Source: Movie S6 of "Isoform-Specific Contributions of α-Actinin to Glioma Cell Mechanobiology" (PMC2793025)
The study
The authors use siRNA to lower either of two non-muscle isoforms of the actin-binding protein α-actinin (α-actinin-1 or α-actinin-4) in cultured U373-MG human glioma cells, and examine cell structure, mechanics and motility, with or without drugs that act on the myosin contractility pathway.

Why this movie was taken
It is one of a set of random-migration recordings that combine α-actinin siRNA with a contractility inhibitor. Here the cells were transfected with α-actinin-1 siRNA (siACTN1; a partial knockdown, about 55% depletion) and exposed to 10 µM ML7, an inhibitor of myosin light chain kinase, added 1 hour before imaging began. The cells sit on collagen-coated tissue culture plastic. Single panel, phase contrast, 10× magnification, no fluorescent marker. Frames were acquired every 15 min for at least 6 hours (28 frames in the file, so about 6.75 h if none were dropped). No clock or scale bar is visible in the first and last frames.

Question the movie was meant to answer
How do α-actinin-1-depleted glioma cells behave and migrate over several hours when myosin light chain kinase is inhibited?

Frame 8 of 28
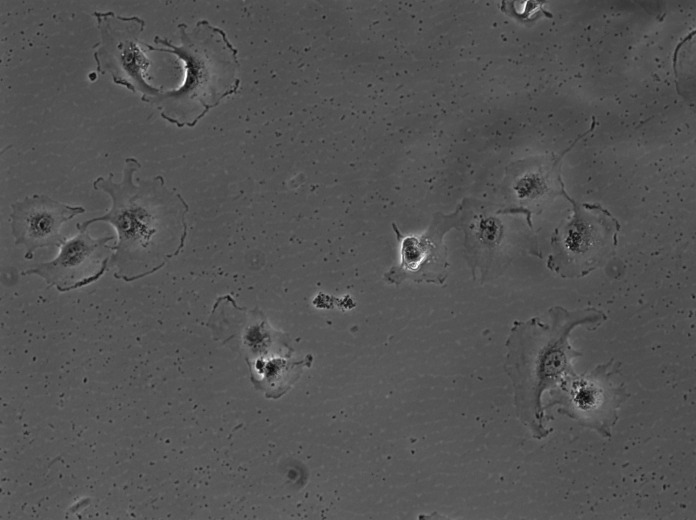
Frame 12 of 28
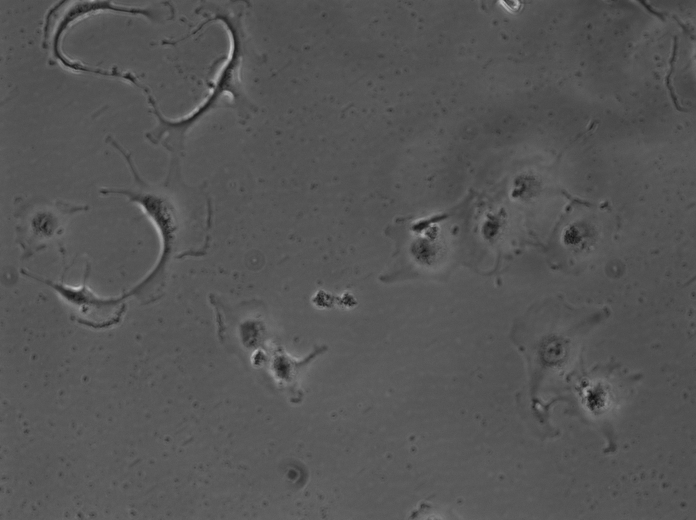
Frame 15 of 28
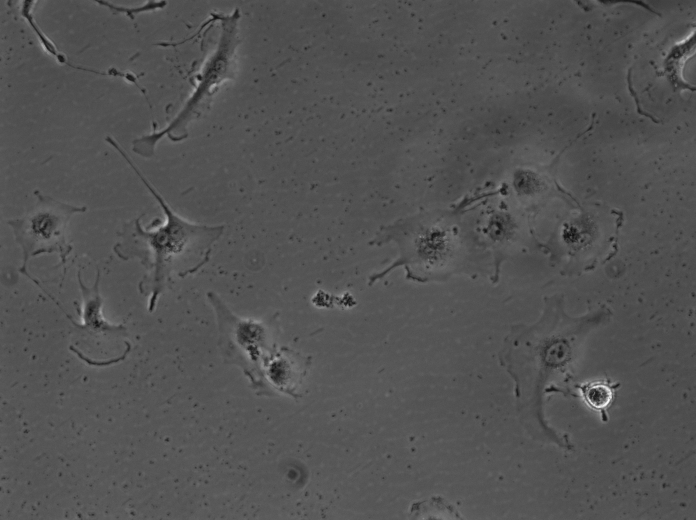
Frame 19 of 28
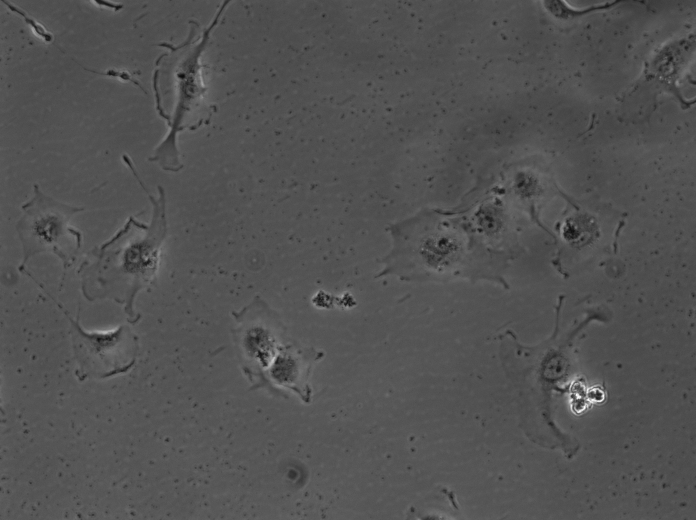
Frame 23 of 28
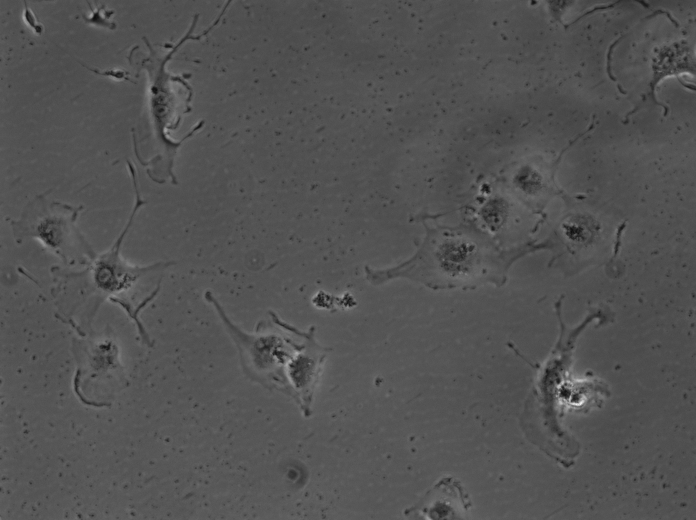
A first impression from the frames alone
A rounded cell partitions into three comparable lobes under MLCK inhibition. Seen: the cell is rounded by frame 15, stays nearly spherical through frame 18, and shows three bright lobes of similar size in frame 19. Established: multipolar mitosis occurs in some cancer cells, and furrowing can be driven by ROCK or citron kinase rather than MLCK. Inference: a three-way furrow completed with MLCK inhibited and α-actinin-1 partly depleted is the best reading, because the lobes respread afterwards. Vigorous blebbing at cytokinesis, or early fragmentation, could also give three lobes in one 15-minute sample. It is a single event.

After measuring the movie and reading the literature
One large glioma cell cleaves three ways
In one movie of glioma cells treated with a myosin-kinase inhibitor and partly depleted of an actin crosslinker, one large cell (one event) rounds up, pinches into three similar lobes seen in a single frame, and flattens again, probably as two or three cells; this looks like the three-way division already known in cancer cells.

What cannot be tested comes first. These are unlabelled phase images every 15 min, so spindle poles, chromosomes, ploidy and abscission are out of reach, and one event cannot tie the shape to the treatment. Completion of three furrows is not shown.

What is seen is one cell. It is spread for over three hours, retracts between frames 14 and 15, stays round for about an hour, and in frame 19 is three bright granular lobes. By frame 20 the lobes are flattening, and protrusions follow. Lobe areas are 180, 219 and 175 px2, together matching the mother's volume within about 20%. Seeds were placed by hand, an unseeded segmentation gave one object, and the count of three is by eye in one frame.

Other movies support reading this as division. The same round-then-cleave course, with two lobes, appears in siCTL+ML7 (S4) and siACTN4+ML7 (S8); in all, 0 of 8 divisions in five movies had a comparable third lobe. Those movies were sampled, not exhaustively scored. The best explanation is a three-way cleavage attempt in a large cell. Its diameter, 21.1 px against 12.4-15.3 px in five others, suggests polyploidy. Against that, a 20.1 px cell in S7 gave no three lobes, S6 and S7 cells look larger overall, and an optical difference was not excluded.

The final state argues against three full daughters: one cleft is shallow, and only two dark masses are clear from frame 25. Either a furrow regressed, or the third cell lies under the neighbour, or this was a two-way division with an indented daughter. Respreading makes fragmentation unlikely. Apparent re-merging also occurred in an undrugged S2 cell, so it is not specific to ML7.

Furrowing under 10 uM ML7 is not surprising: S4 and S8 cells did it, and fly spermatocytes needed 75-80 uM for regression. MLCK inhibition was shown by the authors in bulk blots without siRNA, not in this cell.

The text read does not mention division, and Figure 5 plots only speed. The nearest paper opened, PMC2289843, already shows tripolar division with variable daughter number in human cancer cells. What is left as new is one unlabelled example under this combination. The most relevant unread precedent is Wu et al. 2010, known here by title only. Chromosome and spindle-pole labels at 1-2 min intervals, scored in every treatment arm, would settle furrow number and any treatment effect.

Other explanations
1. Two-way division with the left daughter deeply indented or carrying a large bleb (20%). For: shallow left cleft, two masses from frame 25. Against: three similar sizes, about three dark masses in frame 20, and 0 of 8 comparison divisions had a comparable third lobe.
2. Apoptotic or necrotic fragmentation (3%). For: lobed, phase-bright outline. Against: prompt respreading with protrusions through frame 28. Caspase not testable.
3. Overlap of separate cells (2%). Against: one isolated round cell in frames 16-18; the neighbour's nucleus is separately visible.
Separate causal question: that ML7 plus siACTN1 caused the multipolarity is untested and given under 10%: one event, no S6 denominator, ML7 on for only about 4.5 h, and such divisions occur without it.

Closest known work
Nearest opened: PMC2289843 (excerpts): tripolar and tetrapolar divisions in human cancer lines and HEK293, with time-lapse, including a tetrapolar metaphase ending as three daughter nuclei. Same: multi-way division in transformed human cells. Differs: labelled chromosomes, other lines, no ML7 or alpha-actinin change. Left as new: only one example of the shape under siACTN1 + ML7.
PMC3208627 (opened, excerpts): tetraploid p53-deficient MEFs divide multipolar more often; RhoA or ROCK inhibition lowers this. Its reference 65, Wu et al. 2010, 'Deficiency in myosin light-chain phosphorylation causes cytokinesis failure and multipolarity in cancer cells', was seen as a title only and not found by search.
PMC6721694 (opened, excerpts): multipolar division of polyploid MGC-803 and MCF-7 cells, with and without heat stress.
PMC1888687 (opened, excerpts): 75-80 uM ML-7 makes furrows regress in fly spermatocytes; lower doses had little or no effect.
PMC13325660 (not opened; abstract opening only): viable spontaneous multipolar mitosis in cancer cells.

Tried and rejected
- Silhouette segmentation with distance-transform watershed: one object in frame 19, so it could not count lobes.
- Fixed-threshold blob search missed visible round cells in dim S1 and S2; a relative threshold gave too many hits. Divisions were identified by eye; no rates are claimed.
- Seeded watershed failed on S4 frame 20 and main frame 20, and the S4 frame 19 and S8 frame 17 outlines are uneven; not used for size claims.
- Speck size as a magnification check: inconclusive.
- 'ROCK, not MLCK, drives furrowing', from the failed S7 division: rejected, one cell and no marker.
- 'The three-way furrow completed': not kept.

